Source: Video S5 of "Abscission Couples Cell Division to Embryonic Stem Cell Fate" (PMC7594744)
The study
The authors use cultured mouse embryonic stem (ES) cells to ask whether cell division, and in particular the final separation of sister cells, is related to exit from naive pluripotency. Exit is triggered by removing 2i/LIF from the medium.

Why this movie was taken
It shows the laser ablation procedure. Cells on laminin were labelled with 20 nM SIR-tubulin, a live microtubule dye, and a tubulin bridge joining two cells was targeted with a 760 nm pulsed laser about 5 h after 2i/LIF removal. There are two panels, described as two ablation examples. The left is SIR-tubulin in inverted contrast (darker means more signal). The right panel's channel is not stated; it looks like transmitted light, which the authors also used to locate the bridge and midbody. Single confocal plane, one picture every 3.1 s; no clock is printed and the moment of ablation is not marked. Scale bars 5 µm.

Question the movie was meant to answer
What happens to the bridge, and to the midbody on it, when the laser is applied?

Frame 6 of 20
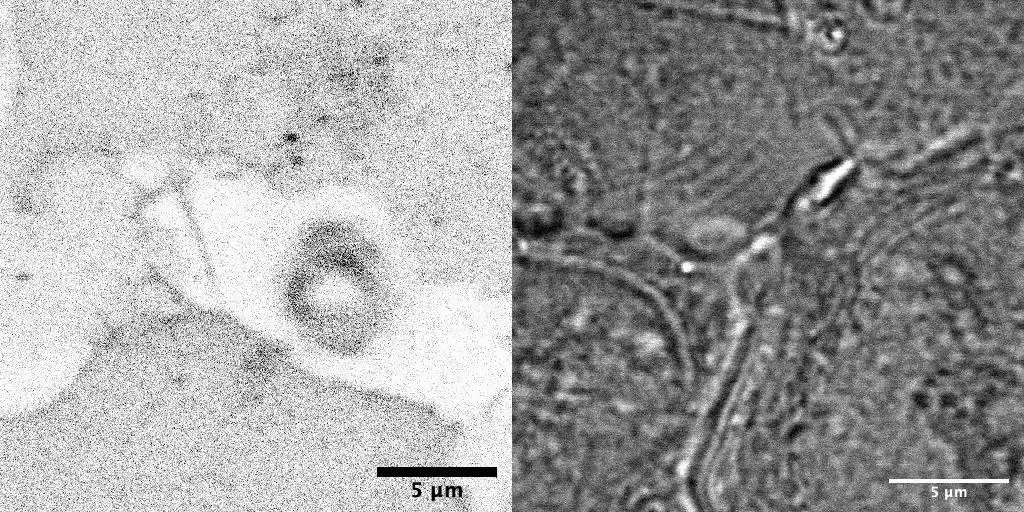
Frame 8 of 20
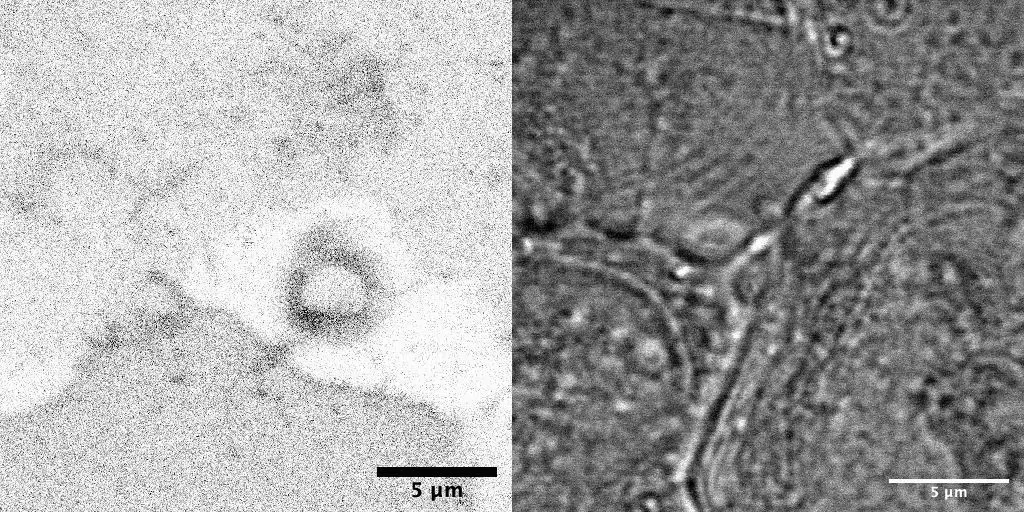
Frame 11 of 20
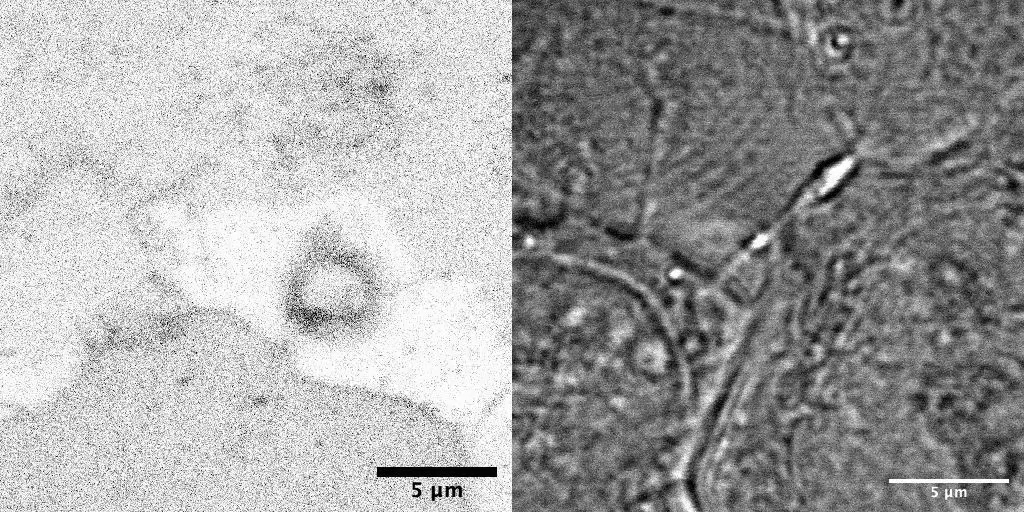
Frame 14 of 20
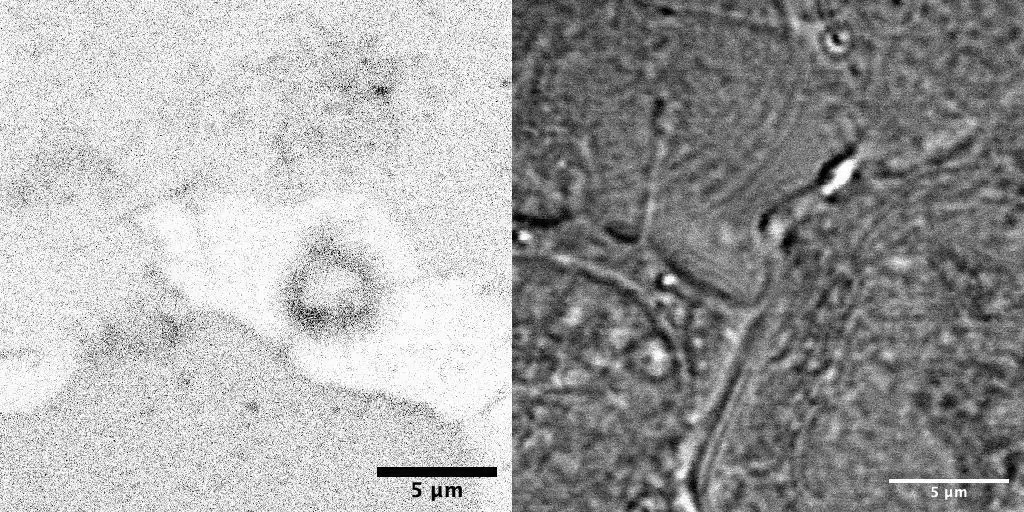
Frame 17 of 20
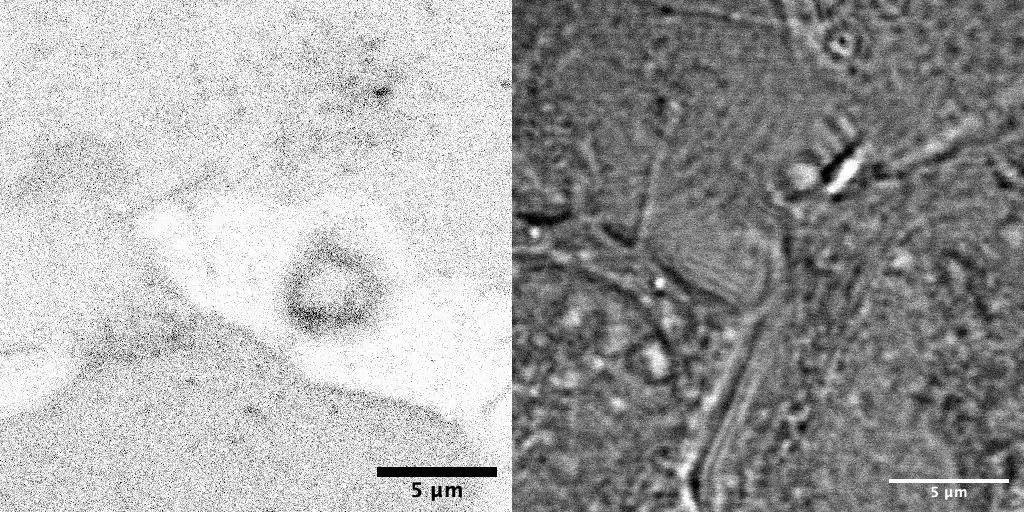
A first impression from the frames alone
A hollow body appears with the cut and keeps an off-round, pointed outline. Seen: within one 3 s interval the bridge is replaced by a hollow body about 4.5 by 5.5 µm. It shrinks slightly by about frame 8, then keeps its size, a blunt apex on the upper-cell side, and a strongest wall facing the lower cell, to about 43 s after the cut. Established: surface tension rounds free gas bubbles and fluid vesicles. Inference: a lasting pointed outline favours fixed or gelled material (burnt or crosslinked cytoplasm, or a coated shell) or something tethered at its apex, over a free bubble. If it is autofluorescent, the ring is not a microtubule structure, and the method leaves residue at the former bridge. The notes list the candidates but do not use the shape to separate them.

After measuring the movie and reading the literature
Laser cut leaves a glowing ring for hours
In one of the two bridge cuts shown, the laser left a ring about 4-5 µm wide that also appeared in the green reporter channel and stayed put for about 12 hours while cells moved past, so in that one case it was probably a fixed residue and not a free gas bubble or a microtubule structure.

What is missing comes first. No undyed cell, spectrum, z-stack or bleaching test exists, so the ring's chemistry and true autofluorescence are untested. The evidence is one ring: 1 of the 2 cuts displayed, since the cut in Fig S6A left none.

That ring is real. It is absent before the cut and present in all 15 frames from frame 6. It starts at 4.8 x 5.75 µm, shrinks within two or three frames to about 4.4 x 4.6 µm, and then barely changes. From frame 8 its outline is a blunt triangle, with a three-fold component of 6-8% of the radius against at most 1% for simulated round rings. The lower-left wall is strongest and the ring moves by no more than 0.02 µm. 'Pointed' is somewhat strong: the departure is small and not there in frame 6.

Shape alone is only suggestive. Video S6, of the same cells, decides more. A hollow ring of matching size sits at the cut site in the green reporter channel. It drifts smoothly by about 3 µm while cells crawl past and divide, and stands above random sites in most sampled frames up to about frame 45. Matching Fig 7F to the movie gives about 15 minutes per frame, not the legend's hour, so it lasted about 12 h. It dims in some frames and is lost afterwards; its red signal is clear only early.

Protein-coated laser bubbles last seconds, a far-red microtubule dye does not explain the green, and a vesicle would be expected to travel with a cell. A fixed, solid or gelled residue is the best account (about 80%). Trapped reporter protein or a mark in the coating could contribute. Photodamage by near-infrared pulses is already known to create fluorescence (PMC4208781); only the setting is new.

The paper prints the ring in Fig 7E and a green spot in Fig 7F, labelling the place as the ablated bridge and destroyed midbody. I found no mention of a residue in the passages read.

Two untested cautions follow. The ring lies in one scored sister and in the REX1-GFP channel, adding perhaps 5 grey levels against 33 if included. And 'midbody destroyed' may go with stronger damage: the upper cell also dimmed by about a third at the cut, though focus could do that. Neither challenges the paper's conclusion as it stands. Recording the ring in all 18 ablated divisions, and cutting undyed, non-reporter cells, would settle both.

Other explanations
1. Free gas bubble as the lasting body: about 2%. Against: frozen outline, green ring for about 12 h; mean lifetimes of femtosecond bubbles are 2.04 s in DMEM and 26.2 s in BSA-PBS. A transient bubble could still have set the cavity and early shrinkage.
2. Microtubule ring or resealed tubulin-rich membrane: about 4%. Against: strong green signal, which a far-red tubulin dye does not give (established), and no movement with either cell. No bleaching test.
3. Membrane vesicle or cell fragment carrying REX1-GFP and GAP43-mCherry: about 8%. For: these reporter cells carry both labels, so the green signal need not be autofluorescence. Against: hollow in green, much stronger in green than red, rigid for 43 s, does not travel with a cell. Trapped reporter protein in a gelled residue is compatible with the main reading.
4. Laser mark in the coverslip or coating, with little cell material: about 5%. For: fixed, and sharpest when the focus looks close to the substrate. No z-stack or cell-free shot separates it.
5. Display artefact: under 1%; the ring is in two separately recorded movies.

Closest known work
Nearest opened: PMC4208781 (passages). Same: near-infrared multiphoton irradiation creates new endogenous fluorescence as a marker of photodamage, including in glioblastoma cells; carbon particles and long-lived bubbles are proposed. Differs: imaging scans, not a bridge cut; no hours-long ring in the passages read. It cites Tiede & Nichols 2006, 'highly fluorescent lesions' in cultured cells (title only, not opened).
PMC9643501 (passages). Same: micrometre bodies near cells after femtosecond pulses. Differs: gas, lasting seconds, no lasting fluorescence.
PMC10939229 (listing only): photodamage monitoring in autofluorescence microscopy.
Left as new: only the setting, a lasting ring at a cut abscission bridge that overlaps a fate reporter. Searches for midbody cuts or residue rings found no match, but cover only titles and abstracts of open papers.

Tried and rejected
Threshold segmentation in frames 7-8 and the threshold centroid in Video S6 (both captured cells; replaced by a radial outline and a template match). In the a check printout the inner 'G' and 'R' labels are swapped by a script slip; those values are not used. Noise as the cause of the off-round shape (synthetic rings). Matching the lower-left-heavy wall between S5 and S6 (not clearly reproduced). The legend's 1 h interval (contradicted by Fig 7F). Automatic ring search in unablated movies (failed: it picked text, scale bars and bridges). The upper cell's sudden dimming fits wounding, leakage or a focus change; unresolved.

